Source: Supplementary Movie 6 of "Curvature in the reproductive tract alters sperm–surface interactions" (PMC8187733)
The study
The authors use droplet microfluidics to enclose individual bull sperm in water-based droplets of about 30 to 140 µm radius, surrounded by oil with surfactant. The soft, curved droplet edge stands in for the folded lining of the fallopian tube, and they examine how sperm swim at edges of different curvature.

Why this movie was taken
It is a longer recording of a sperm in one of the larger droplets, about 110 µm in radius (low curvature). The semen was frozen, thawed and washed in a HEPES-buffered salt solution. Imaging is bright-field in a single panel, with no fluorescent marker; contrast was adjusted. The channel is 62 µm high, so the droplet is a flattened disk held still in a chamber and swimming is mostly in one plane. Parts of neighbouring droplets are visible at the edges. The printed clock runs from 0 to 56.160 s, stated to be real time. Scale bar 50 µm. The paper does not identify the other objects and specks inside the droplet.

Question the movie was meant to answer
How does a sperm move in relation to the curved edge of a droplet this size, and does its behaviour change over about a minute?

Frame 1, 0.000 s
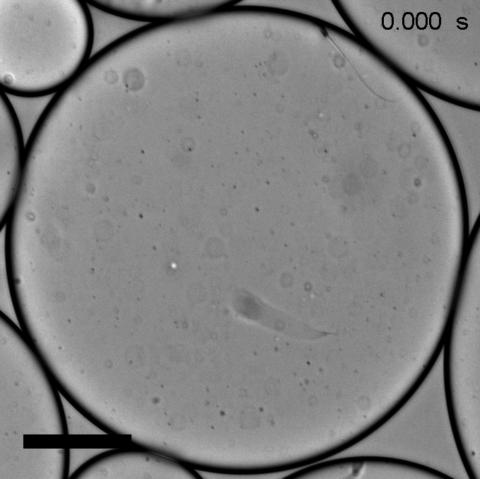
A bull sperm is a self-propelled cell: a flat head carrying condensed DNA, a midpiece packed with mitochondria, and a long flagellum in which ATP-driven dyneins slide microtubule doublets to make bending waves. Waves travelling toward the tail tip push the cell head-first. At this scale drag overwhelms inertia, so it moves only while it beats. In other work, sperm collect at walls, because collision, flagellar shape and hydrodynamics keep turning the head into the surface. Here the wall is a soft water-oil interface curved at about 110 µm radius, about one and a half times the length of a bull sperm (about 75 µm [PMC4876399]). The experiment asks whether so gentle a curve holds the cell, and whether that hold lasts a minute.

At the start one sperm is already at the boundary. Its head is against the interface, while its flagellum, visible for about 50 µm, trails back into the droplet in a shallow arc and curves near its end. This posture would aim thrust obliquely into the wall and along it, probably counterclockwise, but a single frame cannot prove movement.

A smaller neighbouring droplet, about 76 µm in radius, holds another sperm, with its head set almost at right angles into that droplet's edge. It offers a chance comparison at a sharper curve.

A blurred, tapering body of similar length lies in the interior, away from the edge. It could be a second sperm of this droplet, out of the focal plane, but neither its identity nor its motility is established yet.

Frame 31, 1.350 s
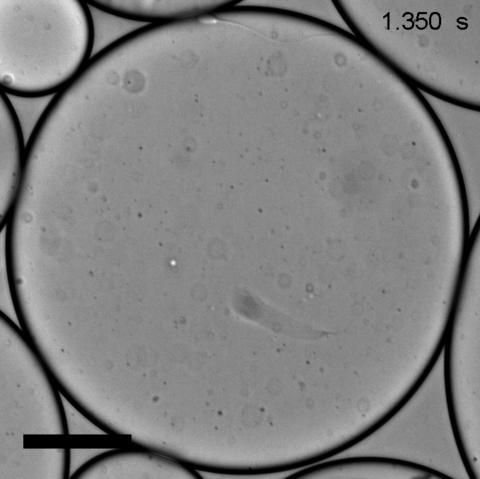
The sperm is motile and the gently curved interface is guiding it: in 1.35 s the head slides about 54 µm counterclockwise, roughly three-quarters of a body length, and never leaves the edge. That is about 40 µm/s, with no pause, so the flagellum is delivering continuous thrust. It changes shape as it goes, from a shallow arc to a longer wave lying closer to the wall, consistent with bends being propagated toward the tip.

The cell's axis has turned with the boundary, as if thrust still presses the head obliquely outward and the wall redirects it. At this pace a full lap would take about 17 s.

The head alternates between a bright profile and a thin dark one, probably because its flat blade rolls about the cell's long axis while it swims.

The sperm in the smaller neighbouring droplet moves along its own edge the other way, clockwise, at about 25 µm/s, and then leaves view. It does not stay aligned: its head meets the wall almost squarely, turns along it, and meets it squarely again about half a second later. Direction is therefore not the same for every cell here.

The blurred interior body has neither advanced nor visibly beaten, so if it is a sperm it is probably immotile; other material remains possible.

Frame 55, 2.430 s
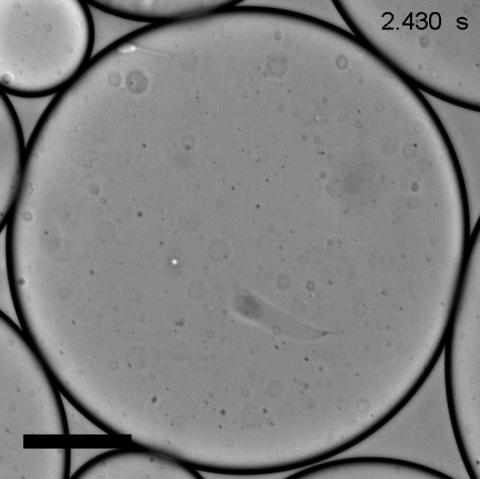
The sperm keeps following the interface counterclockwise, covering about 40 µm in 1.08 s. That is roughly 38 µm/s, almost unchanged, so neither its thrust nor its hold on the wall is weakening. It has gone through about 23° of arc with its head staying within a few micrometres of the edge, which still fits a lap of about 17 s.

The cell's angle to the wall is not fixed. Midway, the flagellum lies on the wall side and the head points nearly along the edge; by the end the flagellum has swung into the interior and the head points distinctly outward. This side-to-side beating probably renews the push into the wall each time, while the interface resists and turns the cell along the curve. Only the front part of the flagellum is clear now, probably because the rest has left the focal plane.

The head again shows bright and thin dark profiles, supporting continued rolling, though these samples cannot give its rate. The interior body remains still.

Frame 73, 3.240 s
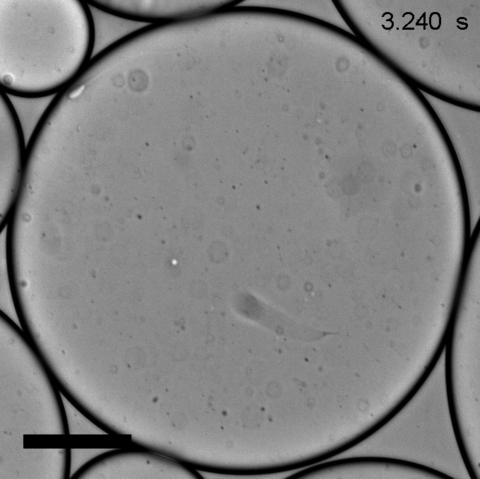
The sperm continues its counterclockwise run with undiminished thrust. Its head advances about 31 µm in 0.81 s, near 38 µm/s, and sweeps roughly 17° of arc without stopping or leaving the interface, so a lap would still take about 17 s. It also passes where a smaller droplet presses against this one without visibly slowing or turning away, which suggests that the local wall contact, not what lies beyond it, is steering the cell.

The head now alternates regularly between a broad bright face and a thin dark edge. This strengthens the case for rolling or rocking of the flat blade, probably driven by a beat that is not confined to one plane. At full frame rate the switch repeats on every second recorded frame, about 11 times a second by the printed clock. That is at the camera's limit, so the true rate could be higher. The visible flagellum meanwhile swings between the interior and the wall side, so the head's push into the interface probably fluctuates but is renewed before the cell can drift off.

The interior body remains still.

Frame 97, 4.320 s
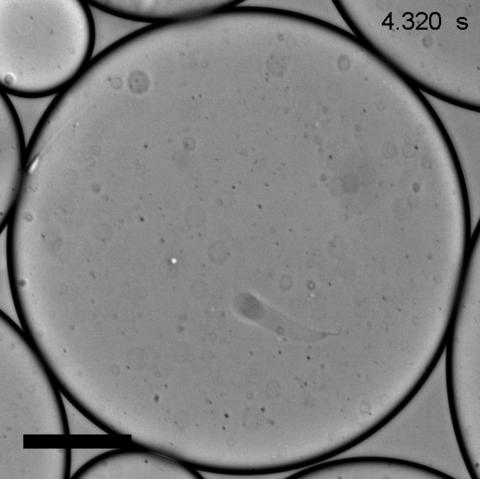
The sperm stays captured by the interface and keeps a steady pace: its head advances about 39 µm counterclockwise in 1.08 s, roughly 36 µm/s, through about 22° of arc. The small difference from the earlier 38 µm/s is within measuring error, so there is no sign that its energy supply or thrust is failing.

The flagellum first swings out into the interior, and the head then tips steeply toward the wall, showing a thin dark profile at about 3.9 s. By 4.2 s the flagellum lies nearly along the boundary and the head has realigned with it. Forward progress continues throughout, so the wall probably turns the outward push into sliding rather than stopping the cell.

The head still switches between bright and dark on about every second recorded frame, but the alternation now skips, with longer bright spells of a few frames. Such irregularity fits bull sperm in other work, which roll rapidly but at uneven intervals while swimming progressively [PMC8387022]. The interior body is unchanged.

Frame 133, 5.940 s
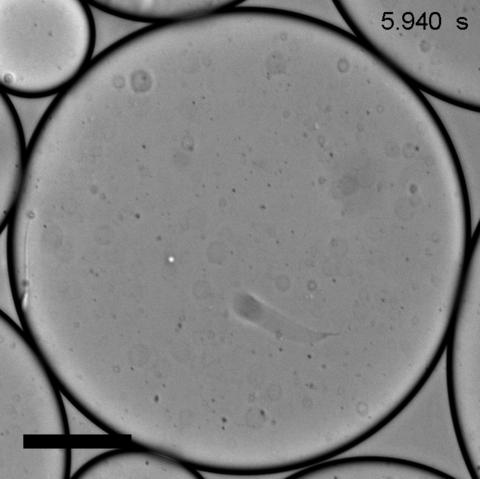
The sperm keeps swimming counterclockwise along the interface with thrust and capture undiminished. Its head covers about 63 µm in 1.62 s, near 39 µm/s, through roughly 36° of arc, so a lap would take about 16 to 17 s.

It slides past the contact with a neighbouring droplet and past two small bodies lying near the edge, without sticking or turning off. Those bodies barely move as the sperm passes, so a general circulation inside the droplet is not what carries the cell; its own flagellum drives it.

At 5.4 s the flagellum angles into the interior with the head tipped outward, then by 5.7 to 5.9 s it lies almost parallel to the wall. Even in that flatter posture the head stays at the edge, so a steep outward angle is probably not needed at every moment. The head again shows broad bright and thin dark profiles, consistent with rolling. The interior body remains still.

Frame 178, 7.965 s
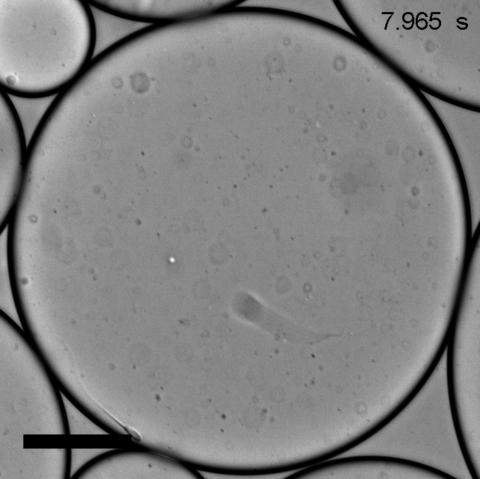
The sperm keeps running counterclockwise along the wall with full thrust: its head covers about 83 µm in 2.03 s, near 41 µm/s and 46° of arc. It has now completed nearly half a lap without detaching, and a full lap would still take about 16 s.

This stretch shows how the hold tolerates changes in heading. Around 6.6 to 6.9 s the flagellum swings into the interior and the head points steeply into the interface. By 7.7 s the flagellum lies nearer the wall and the head, broad face showing, tilts slightly inward, as if about to leave. By 8.0 s it points along the edge or outward again. Such an inward tilt is probably too brief to carry the cell away before the beat swings the head back, supporting the idea that capture depends on average heading, not constant outward pressure.

The small body at the wall stays put after the sperm passes, and the interior body remains still.

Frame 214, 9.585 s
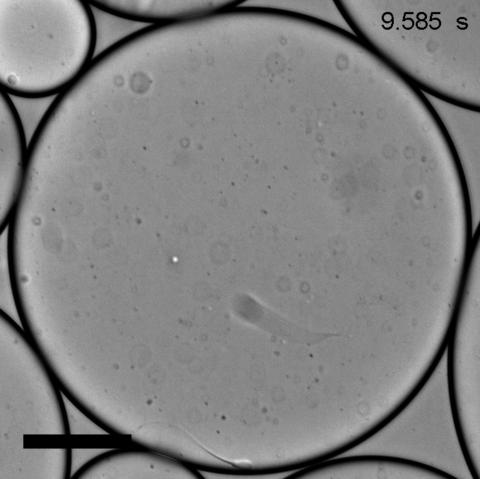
The sperm is still held by the interface and has passed the half-lap mark, but it advances more slowly here. Its head covers about 53 µm in 1.62 s, near 33 µm/s and 30° of arc, compared with 36 to 41 µm/s before. At this pace a lap would take about 20 s. The cell never stalls, so this is probably beat-to-beat variation, or thrust spent pushing into the wall, rather than failing energy supply.

The flagellum is unusually clear. At about 8.5 s it carries two opposite bends in an S and drives the head steeply into the boundary; by 9.0 s it has flattened toward the wall. This fits bends travelling along the tail, though the samples are too sparse to follow one wave.

At 9.3 s the head, broad face showing, tilts inward and sits a few micrometres off the edge, then returns by 9.6 s. Capture therefore survives a brief loss of close contact, probably because the next swing turns the head outward. The interior body remains still.

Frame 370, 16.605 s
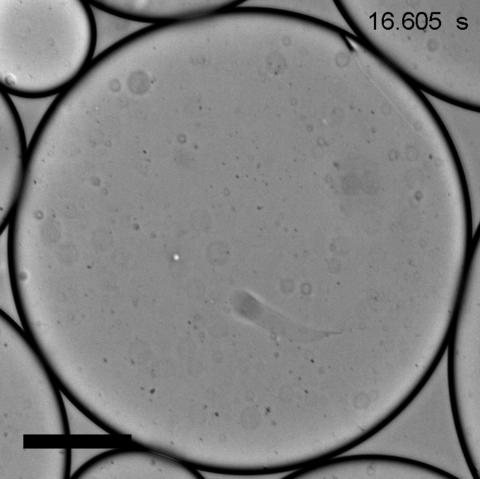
The sperm recovers its earlier pace and stays bound to the interface, nearly closing its first lap, so the slowdown in the last note was temporary rather than failing thrust. Its head travels about 270 µm counterclockwise in 7.0 s, near 39 µm/s, through roughly 150° of arc. Each part of the run is similarly fast, at about 20 to 22° per second, which gives a lap of about 17 s.

Contacts with two more neighbouring droplets neither slow nor divert it, again suggesting that the inner wall alone guides the cell.

The hold still tolerates changing posture. At 14.3 and 16.6 s the head is a thin dark blade tipped outward; at 15.4 s its bright face lies nearly along the wall, slightly off it. Continued rolling is likely, but this sampling cannot give a rate. The flagellum trails close to the wall at the end, probably helping the cell follow so gentle a curve. The interior body still shows no swimming.

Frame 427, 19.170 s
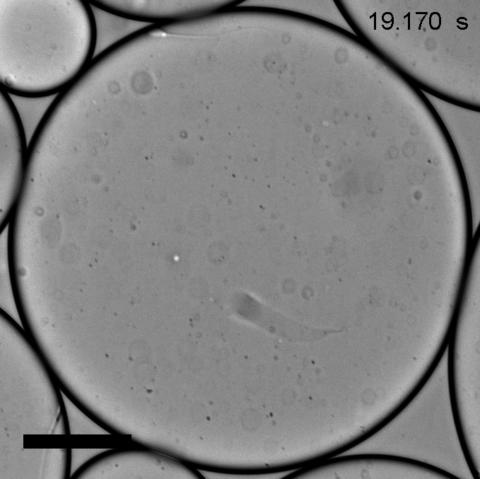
The sperm completes its first lap at about 17 s and starts a second without a pause, so this gentle curvature holds it through a full circuit. Its head travels about 91 µm counterclockwise in 2.6 s, near 35 µm/s and 50° of arc. That is slightly slower than before but within the earlier range, so nothing suggests failing thrust.

By 19.2 s the head is a few micrometres off the wall, with the front of the flagellum nearly straight behind it. Because the cell runs straight while the boundary curves away ahead of it, its axis points outward again. This shows how geometry alone can restore contact, probably with help from the beat and near-wall flow.

Another clearly motile sperm appears in a different neighbouring droplet, following that droplet's own edge, also counterclockwise, at about 16 µm/s or a little under half as fast. Edge-following is therefore not peculiar to one cell. The shared direction need not be a rule, because the sperm seen in the smaller droplet at the start went clockwise. The blurred interior body still does not swim.

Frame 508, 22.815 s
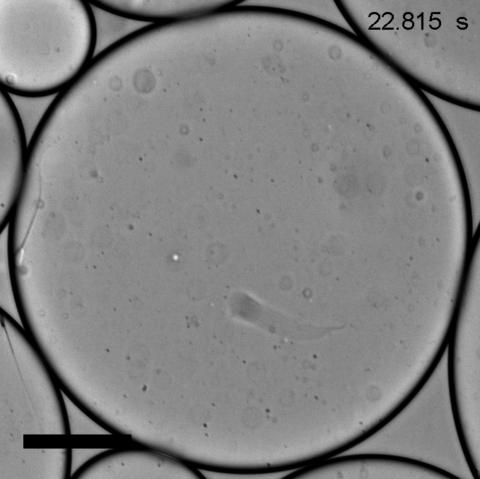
The sperm runs on counterclockwise, well into its second lap, and about 20 s of swimming has cost it neither thrust nor its hold on the interface. Its head covers about 130 µm in 3.6 s, near 36 µm/s and 20° of arc per second, so a lap takes about 18 s, within its earlier range.

At 22.8 s the front of the flagellum comes in obliquely from the interior, yet the head lies nearly along the edge. The tail probably pushes toward the wall while the interface deflects the head, perhaps with some flexing at the neck. The head is just reaching the small wall-side body it passed on lap one.

The sperm in the neighbouring droplet also keeps to its edge, at about 14 µm/s. Its head alternates bright and thin dark too, suggesting both cells roll. Slower swimming has not freed it. The blurred interior body still does not swim.

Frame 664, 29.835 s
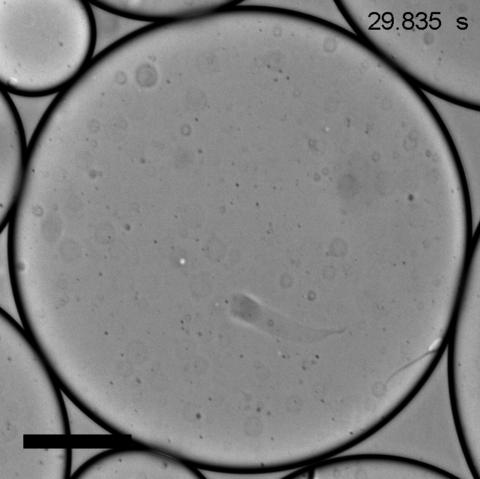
The sperm stays bound to the interface and is about three-quarters through its second lap, with no loss of propulsion after nearly 30 s. Its head travels about 260 µm counterclockwise in 7.0 s, near 37 µm/s and 21° of arc per second, so the lap time is still about 17 s. It passes the small wall-side body without sticking to it or dislodging it.

The hold again survives partial separation. At 25.1 s the head shows its broad face about 4 µm off the edge, tilted slightly inward, while the flagellum bends toward the wall. By 26.3 s the head is back at the interface, tipped outward. Progress over that step dips to about 17° per second before recovering. The head's average outward tilt is below its usual value during the dip, so pressing harder into the wall does not explain it; beat-to-beat variation is more likely.

The first neighbouring droplet's sperm swims out of view by about 26 s, so its capture can no longer be judged. At about 28 s a sperm reappears at the edge of the smaller droplet, and by 29 s its head is pressed almost squarely into that sharper curve and hardly advances. The interior body still does not swim.

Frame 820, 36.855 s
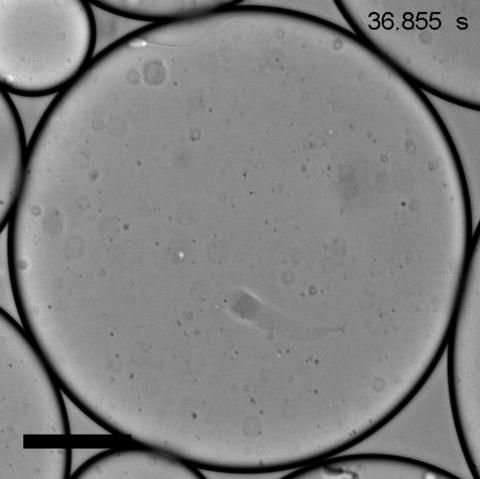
The sperm completes its second lap at about 34 s and starts a third, so more than half a minute of swimming has weakened neither its propulsion nor its capture. Its head covers about 260 µm counterclockwise in 7.0 s, near 37 µm/s and 21° per second, giving the same 17 s lap. The rate varies only between about 19° and 23° per second, with no stall.

At 33.3 s the flagellum is clear for much of its length, carrying gentle opposite bends close beside the wall while the broad head lies just off it. By 35.6 s the head is a thin dark blade at the interface. At 36.9 s its bright face is tipped outward, with the tail cutting across the curve. Such renewed outward headings probably maintain the hold.

The sperm in the smaller droplet behaves differently. Its head stays at nearly the same place on the sharper curve, creeping clockwise at only about 2 µm/s, and from about 34.5 s the front of the cell is bent into a hook against the wall. A second sperm enters along the same edge at about 36 s. Sharper curvature may favour pushing over sliding, but poor motility of these cells could do the same.

Several specks near the edge of the main droplet have shifted only a few micrometres, mostly clockwise, further evidence that circulating fluid is not carrying the cell. This could be weak return flow from its swimming or unrelated drift. The interior body still does not swim.

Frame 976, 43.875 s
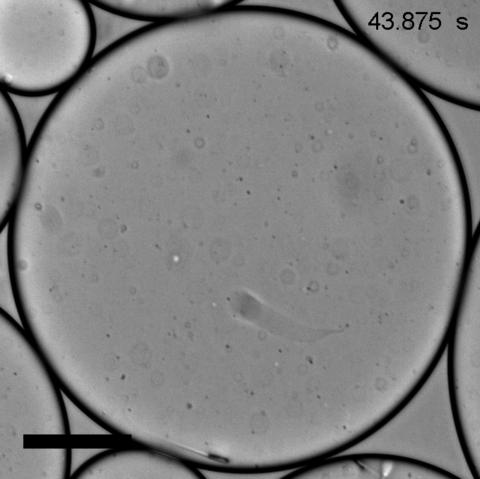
The sperm is past the halfway point of its third lap, and after nearly 44 s it is still swimming and still captured: its head travels about 260 µm counterclockwise in 7.0 s, near 37 µm/s and 21° per second. That sustained pace implies that ATP supply to the dyneins is keeping up with continuous beating.

Near 39.2 s the head is a thin dark blade driven steeply outward where a neighbouring droplet touches, yet progress around that moment stays near 20° per second. Pushing hard into the interface therefore costs this cell little forward speed, probably because the slippery wall turns the push into sliding. At 39.6 s it sits about 6 µm off the edge and is soon back.

At 40.4 and 41.6 s the flagellum is visible as a shallow arc spanning the curve from its interior side, aiming the head outward again. It passes close to the small wall-side bodies without displacing them.

In the smaller droplet the second sperm advances counterclockwise toward the first at only about 5 µm/s, its head alternately lying along the wall (37.8 and 40.2 s) and pressed squarely into it (39.4 s). The two heads meet and overlap at about 42.5 s. Neither glides steadily like the sperm in the larger droplet. The interior body still does not swim.

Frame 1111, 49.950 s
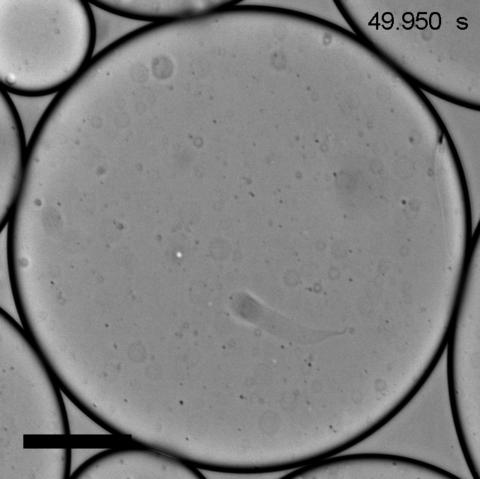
The sperm is still captured and close to finishing its third lap, so nearly 50 s of swimming has neither exhausted it nor freed it. Its head travels about 220 µm counterclockwise in 6.1 s, near 36 µm/s and 20° per second, within its earlier range.

Its slowest stretch, about 18° per second, ends at 46.8 s with the flagellum slanting in from the interior and the head tipped outward. Over the whole stretch, however, the head's outward tilt is no greater than usual, and at 49.9 s the head is a thin dark blade tipped outward again after a stretch at about 21° per second. Outward heading and slowing therefore do not go together, and the dip is probably ordinary variation in the beat.

At 49.0 s the flagellum bows into the interior; by 49.9 s the head is tipped more steeply into the wall, with the tail again on its interior side. Because the wall bends while this long tail cannot match it exactly, thrust is probably redirected outward repeatedly, maintaining capture.

In the smaller droplet the two sperm part: one leaves view clockwise by about 45 s, while the other moves counterclockwise at about 5 µm/s, its head again meeting the wall at a steep angle, and is gone by about 50 s. After their overlap it is not possible to say which is which. The interior body still does not swim.

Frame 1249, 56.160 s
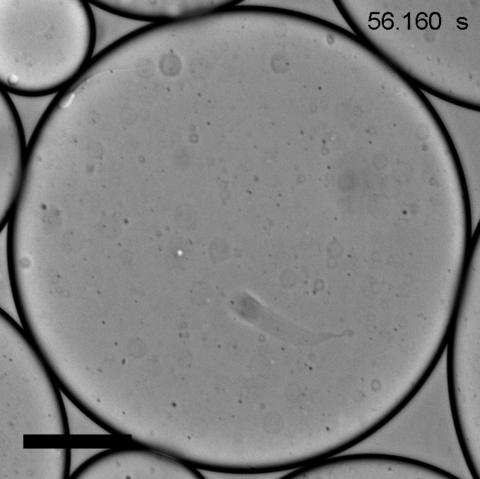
The sperm finishes its third lap at about 52 s and begins a fourth, so for the whole recorded 56 s this gentle curvature holds it without a lasting detachment or reversal. Its head covers about 200 µm counterclockwise in 6.2 s, near 33 µm/s and 18° per second, which would make a lap of about 19 to 20 s.

The loss is concentrated between about 50 and 53.5 s, at about 17° per second, the longest slow stretch of the recording; progress then recovers only to about 19° per second. The wall here is not the reason, because the cell covered the same arc at about 20 to 21° per second on its two earlier full passes. Nor is steep pushing: the head is a dark blade tipped into the wall at 53.1 s, but lies broad-faced along the edge at 52.0 and 52.7 s within the same slow stretch. Weaker thrust from late fatigue is possible, but the record ends too soon to tell it from ordinary variation.

At 54.0 s the head, broad face showing, tilts inward about 5 µm off the edge, then returns within 0.3 s, so capture survives even at the slower pace. At 56.2 s the flagellum arcs well inside the wall while the bright-faced head lies beside it, so capture does not require the whole tail to hug the interface. The interior body never swims, and its identity remains open.

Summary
A bull sperm pushes itself head-first with dynein-driven bending waves of its flagellum. At this scale inertia is negligible, so continued movement means continued beating and ATP supply. The sperm is already at the water-oil interface at 0 s. It then circles counterclockwise, finishing laps near 17.0, 34.4 and 52.3 s and beginning a fourth by 56.16 s. Its head averages about 36 µm/s, or 20 to 21° per second. Successive laps take 17.0, 17.4 and 17.9 s, a small but measurable decline that comes largely from one slow stretch, about 17° per second, between 50 and 53.5 s.

The flagellum swings between the interior and the wall, and the head alternately tips outward, lies along the edge, or sits a few micrometres off it. The nearly straight cell repeatedly meets a boundary curving across its path, so thrust probably keeps renewing contact while the interface turns the head. Near-wall flow may help. Wall-side bodies stay close to where they were as it passes, and specks near the edge creep slightly the opposite way, so circulating fluid is not carrying it.

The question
This sperm follows the edge of a droplet of about 110 µm radius throughout, always in the same direction. Over 56 s its behaviour does not change in kind: it shows no lasting detachment, reversal or stop, only separations of up to about 6 µm and modest changes in pace. The movie answers clearly for this cell. The frames at 0, 4.32, 16.605, 29.835 and 56.160 s all show the head at or beside the boundary, with the intervening frames linking them into one run. It answers only partly for sperm in general. A sperm in another neighbouring droplet also followed its edge counterclockwise, at about 14 to 16 µm/s. It does not show how capture began, or separate contact from hydrodynamic attraction. Absolute speeds depend on the printed clock: a companion movie shows the first 141 frames of this same run at 0.07 s per frame instead of 0.045 s, which would make the pace about 23 to 24 µm/s and the laps about 26 to 28 s. Angles, lap order and relative slowing are unaffected.

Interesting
First, sperm in a smaller neighbouring droplet, about 76 µm in radius, behaved differently. One moved clockwise at the start with its head repeatedly square to the wall. From about 28 to 49 s, two pressed head-on or hooked against the edge, mostly advancing only about 2 to 5 µm/s, and met near 42.5 s. This fits sharper curvature favouring pushing over gliding, and shows that direction is not the same for all cells. Confidence is moderate for the behaviour, low for the cause, because only a slice of that droplet is visible and those cells may be less vigorous. Following the same cell at two curvatures would test it.

Second, steep outward tipping does not slow this sperm: head tilt and pace are almost unrelated across the run (correlation about +0.2). The wall probably converts the push into sliding. Confidence is moderate; high-speed tracking of head angle, beat phase and speed could test this.

Third, the head alternates between a broad bright face and a thin dark blade, on about every second recorded frame in the first 6 s (about 10 times a second by the printed clock) with irregular gaps. The cell probably keeps rolling or rocking while wall-bound, so its beat is not confined to one plane; other work finds that bull sperm roll at irregular intervals while swimming progressively [PMC8387022]. Confidence is moderate; the rate is at the camera's limit and could be higher. Imaging at several hundred frames per second, or in three dimensions, would settle it.

Fourth, the blurred tapering interior body stays in place while nearby specks shift. It could be an immotile sperm stuck to the chamber's top or bottom surface, or debris. Confidence is high that it does not swim, low about its identity. Refocusing and DNA and viability stains would test this.

